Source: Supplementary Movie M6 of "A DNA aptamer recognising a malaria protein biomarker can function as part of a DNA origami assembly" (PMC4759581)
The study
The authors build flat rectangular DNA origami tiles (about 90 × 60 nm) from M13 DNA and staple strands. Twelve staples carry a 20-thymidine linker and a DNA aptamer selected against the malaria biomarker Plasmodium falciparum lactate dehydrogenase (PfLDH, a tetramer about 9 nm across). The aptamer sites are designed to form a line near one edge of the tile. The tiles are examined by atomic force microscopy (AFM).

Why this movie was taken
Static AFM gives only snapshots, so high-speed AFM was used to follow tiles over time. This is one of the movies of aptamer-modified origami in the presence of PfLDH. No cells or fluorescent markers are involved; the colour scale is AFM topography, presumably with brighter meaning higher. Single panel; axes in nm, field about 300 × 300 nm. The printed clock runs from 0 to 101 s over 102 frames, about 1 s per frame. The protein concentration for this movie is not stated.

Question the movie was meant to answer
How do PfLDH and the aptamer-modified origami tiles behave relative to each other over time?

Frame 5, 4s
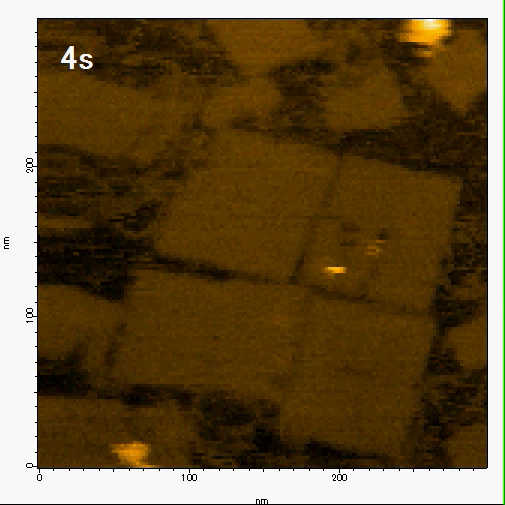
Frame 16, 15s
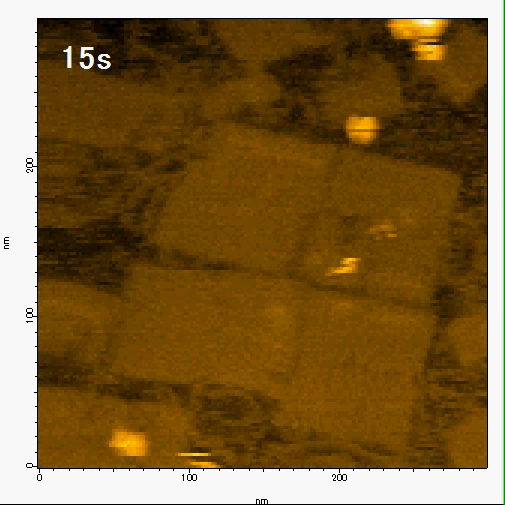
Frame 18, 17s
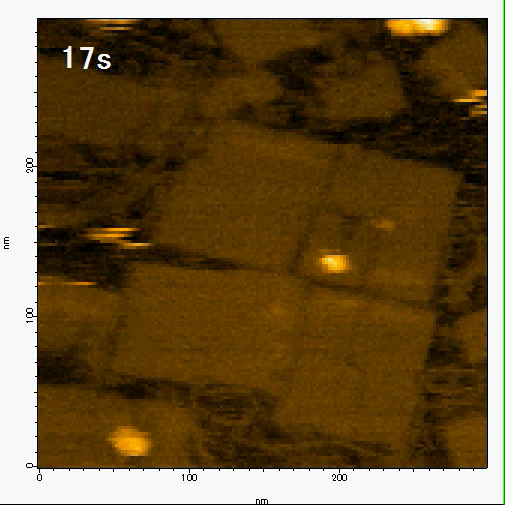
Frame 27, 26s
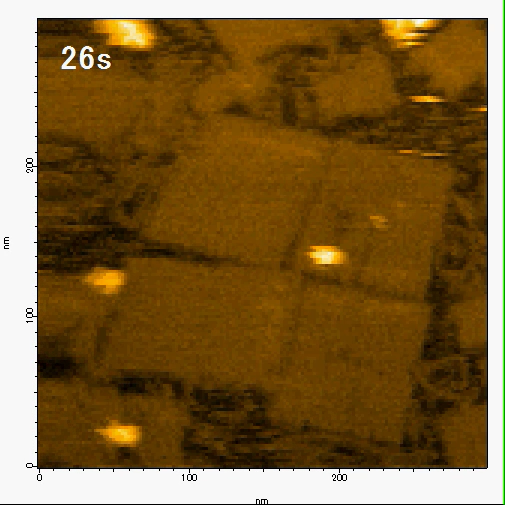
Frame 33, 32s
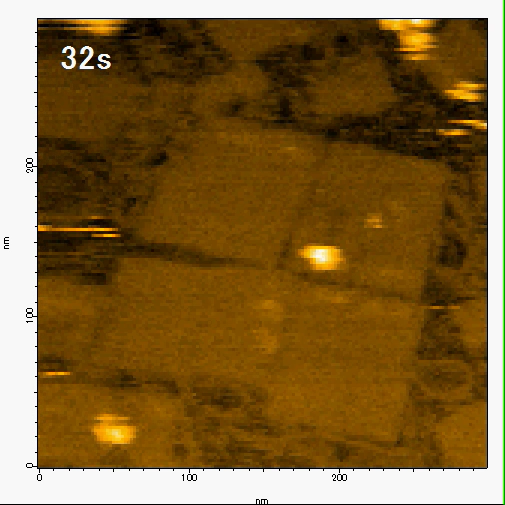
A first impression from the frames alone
Repeated near-loss and recovery of one site over about 98 s. Frames: the site alternates between a compact spot and a few offset scan lines (for example 14-15, 28, 50-51, 57, 60, 72, 78 and 95 s), yet recovers near the same place. In the thinnest frames, 57, 72 and 95 s, it is seen in only one or a few lines. Inference: within a scan the protein may swing out on a changing number of aptamer contacts, or unbind and rebind before escaping. PfLDH being a tetramer makes several contacts possible, but the contact number is not seen. Rapid exchange between molecules and tip-driven displacement remain alternatives.

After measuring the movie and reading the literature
Captured particle flickers on its DNA tile
In one movie, one protein-like particle held on a DNA tile repeatedly broke into a few scan lines, shifted about 4 nm sideways and came back over about 98 s before leaving that spot, while one neighbouring particle stayed mostly whole; why it flickers was not tested.

What caused the flicker was not tested: the files hold no force series, no KCl-free match and no one-aptamer tile. What can be said concerns one site in one movie.

A bright particle sits near the left extension of a faint aptamer band on its tile (by eye). It is plausibly PfLDH. It is absent at 0 s, present from 1-2 to 100 s and absent from that spot at 101 s. Between, 24 of 91 frames are fragmented, against 6 of 91 for a control particle on another tile. A more permissive rule gives 36 against 0, but counts blanks at the footprint edge. The strictest reading, a blank line between bright lines in one scan, gives 12 against 4. So the first reader's flicker and recovery are real, while loss and return within a single scan is less secure.

In fragmented frames the remaining lines lie about 4 nm to the right (p = 7e-7, frames treated as independent). That is roughly along the aptamer band, but the band is only about 11 degrees from the scan axis, so stepping between aptamers and pushing by the tip look alike.

I favour a weakly held particle disturbed by the tip on flexible linkers, at about 55%. The supplement says KCl was added during this movie and led to dissociation, and the legend says it appears to weaken interaction with the origami. Proteins in M4 and M5 show blank core lines in 2 of 167 protein-frames, but those spots were re-centred and the buffer differs, so this is suggestive only.

Several results speak against me. A loose object flickers in M5, where no KCl is stated. The control is lower than the site, so it may feel less force. Bare-tile areas also carry more bright pixels in fragmented frames. The site's size changes between episodes, which leaves exchange of molecules open. At 100-101 s lines appear higher on the same tile, so the particle may have moved rather than been swept away. Changing contact number has no clean two-state positions and only weak clustering in time behind it.

The paper mentions dissociation in M6 but calls binding stable overall, and I found no mention of this flicker. The nearest paper opened, PMC11475364, shows such flicker for streptavidin on origami. What is left is one aptamer-held example with a small sideways shift: a modest case of a known behaviour.

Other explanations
1. Changing number of aptamer contacts (first reader's lead): about 20% as main cause; can coexist with tip pushing. For: the shift lies roughly along the aptamer band, and the authors suspect two aptamers per protein. Against: band direction is only about 11 degrees from the scan axis (by eye), so it cannot be told from pushing; line positions spread from about -3 to +6 px with no clean two-state split; weak clustering in time (p = 0.10); no contact count.
2. Exchange of molecules at a good site: about 15%. For: apparent area differs between episodes, about 29, 85, 65-70, 106, 41-45 px. Against: control area also varies (71-106) and also peaks at 86-89 s; return within a few lines would need very fast capture.
3. Imaging artefact alone: about 5%. Against: control area unchanged in those frames. For: bare-tile areas have more bright pixels in hand-picked fragmented frames (1.4 versus 0.03 per frame, no test), so some streaking is not confined to the site; 93 s is a registration jump.
4. Aggregate or debris instead of PfLDH: about 5% or more; identity is inferred from position.

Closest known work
Nearest: PMC11475364 (opened, passages): streptavidin on biotin-tagged origami flickers in HS-AFM at 50 ms per frame; 88% fluctuating sites with single flexible linkers, 35% with paired linkers; tip-induced loss. Same: on/off flicker of a linker-held tetramer. Left as new: an aptamer-held particle, seen line by line, with about 4 nm shift; one site only.
PMC7496922 (opened): tip disrupts single and, less, paired streptavidin binding; lateral force suggested. Differs: frame-level occupancy, no aptamer.
PMC7305102 (opened, passages): antibodies on origami go from wandering to one-arm to two-arm binding. Differs: antibody, locking in rather than repeated near-loss.
PMC4759581: source paper (opened).

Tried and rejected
Slow-scan direction from continuity between frames: inconclusive, so no order within a frame is claimed. Clean two-position state: not seen. Clustering of fragmented frames: 31 runs, 36.3 expected, p = 0.10. Link with streaking on mica at right: p = 0.33. Phase-correlation drift correction failed (a 151 px shift) and was replaced. My earlier figure of 13 frames with a clear interior blank was too loose, because four (57-60 s) are blank only at the upper side; replaced by 12 of 91 versus 4 of 91 for the control. My earlier statement that M4 and M5 reach at most 1 of 80 was wrong for M4 (1 of 15); replaced by 2 of 167.

